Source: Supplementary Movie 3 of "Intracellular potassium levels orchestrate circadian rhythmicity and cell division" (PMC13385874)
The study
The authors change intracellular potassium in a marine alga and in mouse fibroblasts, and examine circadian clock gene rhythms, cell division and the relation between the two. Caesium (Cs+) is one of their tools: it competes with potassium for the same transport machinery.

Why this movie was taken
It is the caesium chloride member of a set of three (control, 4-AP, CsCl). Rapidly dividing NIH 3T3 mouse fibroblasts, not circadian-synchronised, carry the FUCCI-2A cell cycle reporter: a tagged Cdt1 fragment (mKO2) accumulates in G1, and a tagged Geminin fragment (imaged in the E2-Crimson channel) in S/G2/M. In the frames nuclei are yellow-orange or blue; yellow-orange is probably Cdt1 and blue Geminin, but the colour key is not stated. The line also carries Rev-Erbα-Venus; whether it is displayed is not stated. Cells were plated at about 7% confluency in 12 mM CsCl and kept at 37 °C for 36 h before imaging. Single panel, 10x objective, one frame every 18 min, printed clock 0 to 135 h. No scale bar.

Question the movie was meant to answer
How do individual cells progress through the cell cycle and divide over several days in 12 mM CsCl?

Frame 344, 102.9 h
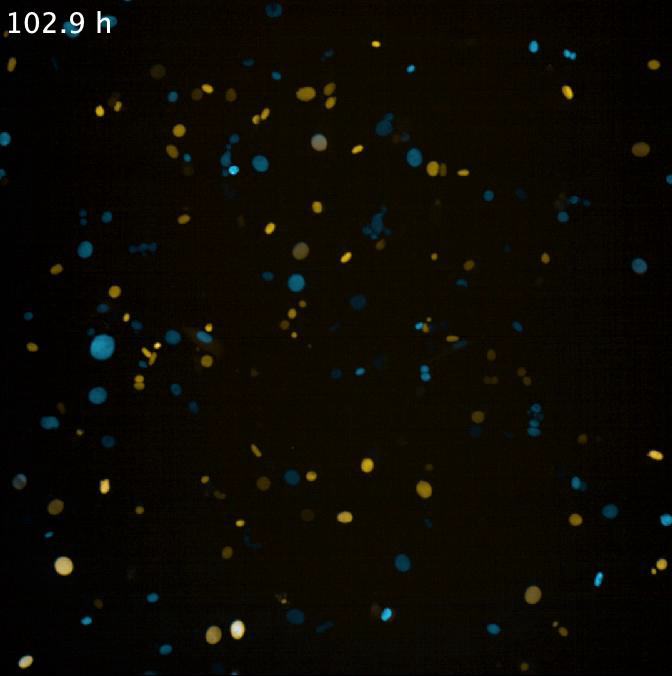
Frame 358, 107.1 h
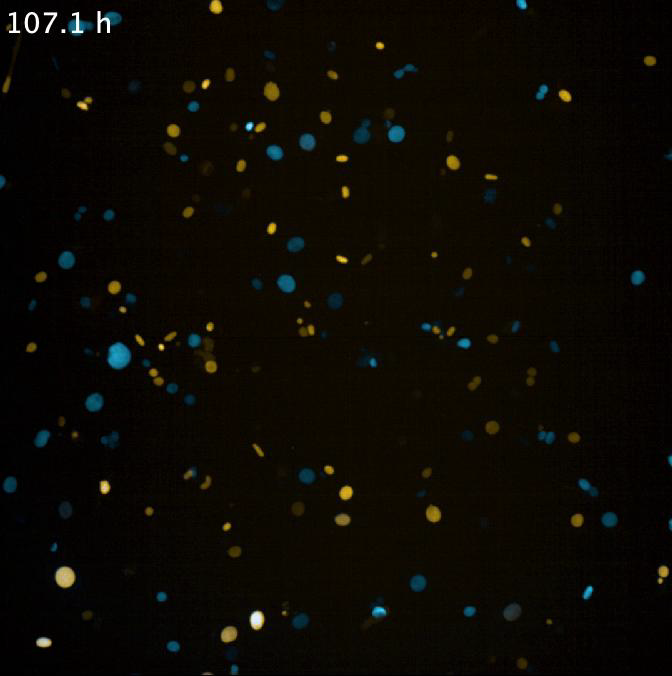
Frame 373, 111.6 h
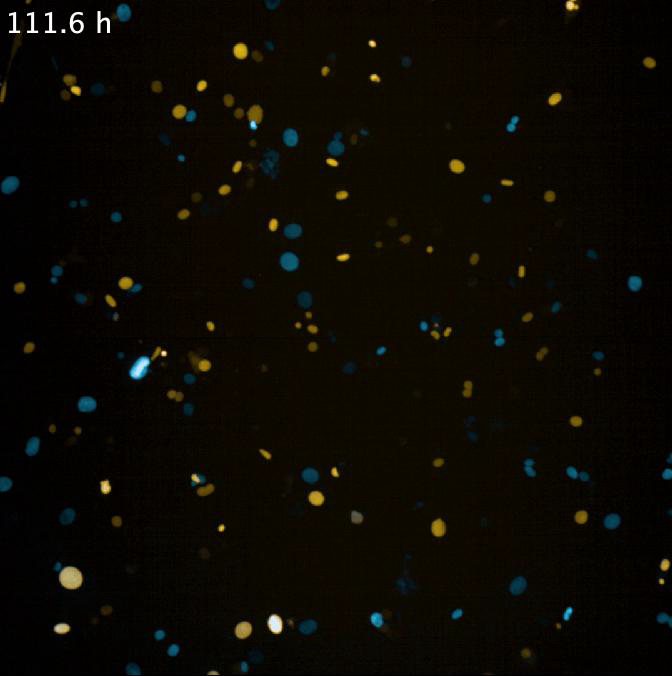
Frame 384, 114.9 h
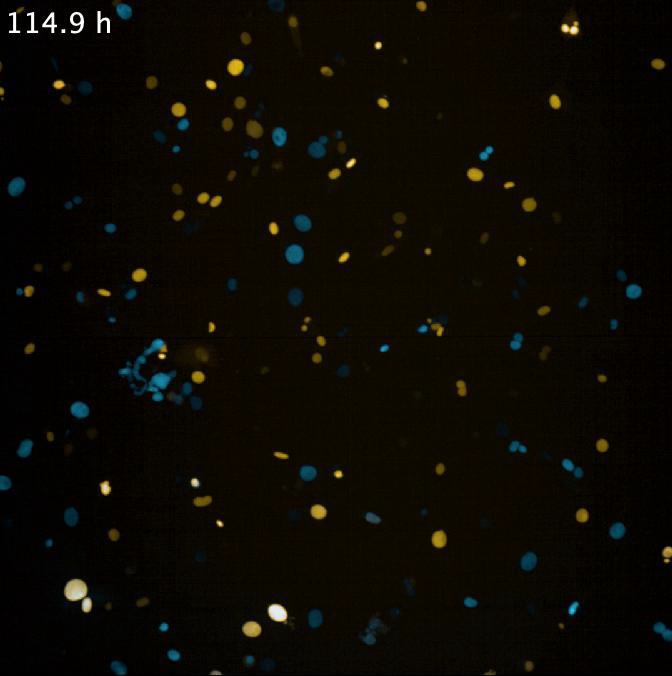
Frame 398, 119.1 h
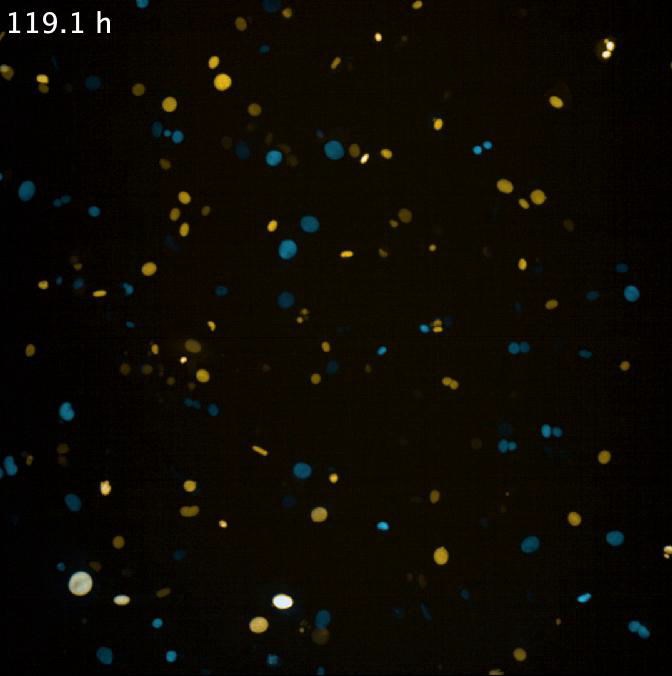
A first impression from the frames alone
Compact stage lasting only one or two frames, then lobing without a two-way split: exit too fast for classical arrest and slippage. Frames (notes): whole nuclei become compact and much brighter for about one 18 min frame, then re-spread as lobes in the next one or two. Knowledge: slippage after spindle poisons usually follows hours of checkpoint arrest. Inference: these cells may leave mitosis prematurely with a weak or bypassed spindle checkpoint, or revert from early mitosis towards G2. Geminin remaining in the lobes would fit Cdk1 falling without full APC/C activation. Altered potassium or cell volume could act through mitotic rounding, which depends on osmotic pressure.

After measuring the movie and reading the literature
Caesium-treated cells stay long in misshapen division
The brief bright, compact stage seen in caesium-treated cells is the ordinary start of division, also seen in untreated cells; what differs is that afterwards most trackable caesium-treated cells stay lobed and Geminin-positive for about three hours, against about one hour in untreated cells.

What cannot be tested comes first: there is no DNA, membrane or spindle marker, no salt-matched control movie and only one caesium movie. Cause and mechanism are therefore open.

The first reader saw Geminin-positive cells that shrink and brighten for one frame and then spread into lobes. This is correct in 4 of 4 named cells, with unchanged neighbours and no repeated frames.

The interpretation, exit too fast for arrest, is not supported. Untreated and 4-AP cells show the same compact frame at the start of ordinary division: the nucleus shrinks, becomes a larger round blob, splits and loses Geminin. Summed Geminin rises equally on expansion, 1.59-fold in control and 1.63-fold in caesium. The compact frame is thus mitotic entry. The lobes come later, when Geminin has probably spread through the cell, so they are likely a misshapen cell body; a lobed re-formed nucleus is not excluded.

Timing was tested twice. In hand-picked cells, Geminin lasted a median 3.3 h after compaction in caesium (n=13) and 1.2 h in control (n=11). Because that choice favoured lobed cells, I then selected events automatically, without regard to outcome. Of 23 completed caesium events, 19 lasted at least 2.4 h; 0 of 9 control and 0 of 7 4-AP events did. Ten caesium, three control and one 4-AP event never reached the end point, and many of those are not mitoses; with them included the control comparison weakens to p=0.013. The first reader's first cell, at 1.5 h, is within the control range. Two cells stayed smooth and round before lobing, as in a long mitosis.

Other results are less clear. A simple count of irregular shapes gave 4.3% in caesium and 4.0% in 4-AP. Cdt1-positive nuclei appeared near 3 of 8 followed cells, two more uncertain; others fragment, so both survival and death occur.

The paper says nuclear morphology was not substantially aberrant. Its own Supplementary Fig. 4 shows roundness falling to about 0.55, growth near zero and about 40% failing to complete division at 12 mM, and its Fig. 4c trace shows a Geminin jump with slow decline. Neither text nor reviewers discuss mitosis. The nearest opened work is slippage-induced nuclear deformation and mitotic rounding mechanics. What remains new is small: a long, lobed division in caesium, in one movie, possibly only toxicity.

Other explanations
(1) First reader: exit after one frame with weak checkpoint. About 5%. Against: compact frame is normal mitotic entry; 19 of 23 completed events last longer than any of 9 completed control events. For: cells A, 200 and 404 end in 5-6 frames, within the control range.
(2) Early re-formation of a multilobed nucleus with late Geminin loss (slippage-like). About 15%. For: round sub-lobes in B, C and 143. Against: lobes move and change from frame to frame and can span up to about twice the nuclear area. Not excluded without a DNA marker.
(3) Mitotic death or apoptosis as the main cause. About 10%. For: 143 keeps a bright spot, 134 and 90 fragment, net growth is near zero in the paper. Against: Cdt1-positive nuclei appear near 3 of 8 followed cells (404, 181, 185), with 414 and 164 uncertain; linkage is by proximity. May hold for a minority beside prolonged mitosis.
(4) Focus, stitching or display artefact. Below 2%: neighbours unchanged, signal step as in control.
(5) Crowding or density. The control is denser, but 4-AP has comparable low density and 0 of 7 long events.

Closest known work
Nearest opened: PMC13672370: mitotic slippage, forced by other drugs, yields tetraploid cells with deformed lobed nuclei. Same: lobed figures after a failed mitosis. Different: nuclear shape after exit, with DNA markers, no caesium. PMC7423972 (opened), review: blebs are rarely seen in early mitosis, over-contraction causes mitotic blebbing, ion channel knock-downs lower rounding force, and cells unable to round have spindle defects. Gives a possible route, but no caesium. PMC3732234 (opened): Erg K+ channel block in mouse ES cells changes volume and abolishes blebbing, so opposite in blebbing. PMC2198941 (opened): volume falls as cells round into mitosis. PMC6304118 (opened): FUCCI detection of drug-induced G2/mitotic arrest; no useful passage returned. PMC3567983 (abstract only): metaphase trapping by an endocytosis inhibitor. Left as new: longer, lobed Geminin-positive division in 12 mM CsCl in NIH 3T3; no mammalian caesium report found in openly licensed PMC titles and abstracts.

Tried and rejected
Against or unhelpful: (a) irregular blue objects 4.3% CsCl, 2.3% control (crowding-confounded), 4.0% 4-AP: shape count does not separate CsCl from 4-AP. (b) 10 of 33, 3 of 12 and 1 of 8 automatic events censored; several are not mitoses; including them weakens the control comparison to p=0.013. (c) Event 45 (8 frames) among the 23 is probably an interphase overlap; event 423 is mis-timed. (d) The automatic filter missed B, C and D. (e) Tracking failed for hand-picked 69, 75, 134, 449 and merged neighbours for 143 and 90, left out of a check statistics; 75 and 134 look quick. (f) First multiprocess segmentation returned nothing. (g) First detector's 77, 99 and 55 hits were too impure for rates. (h) Inspection was not blinded.

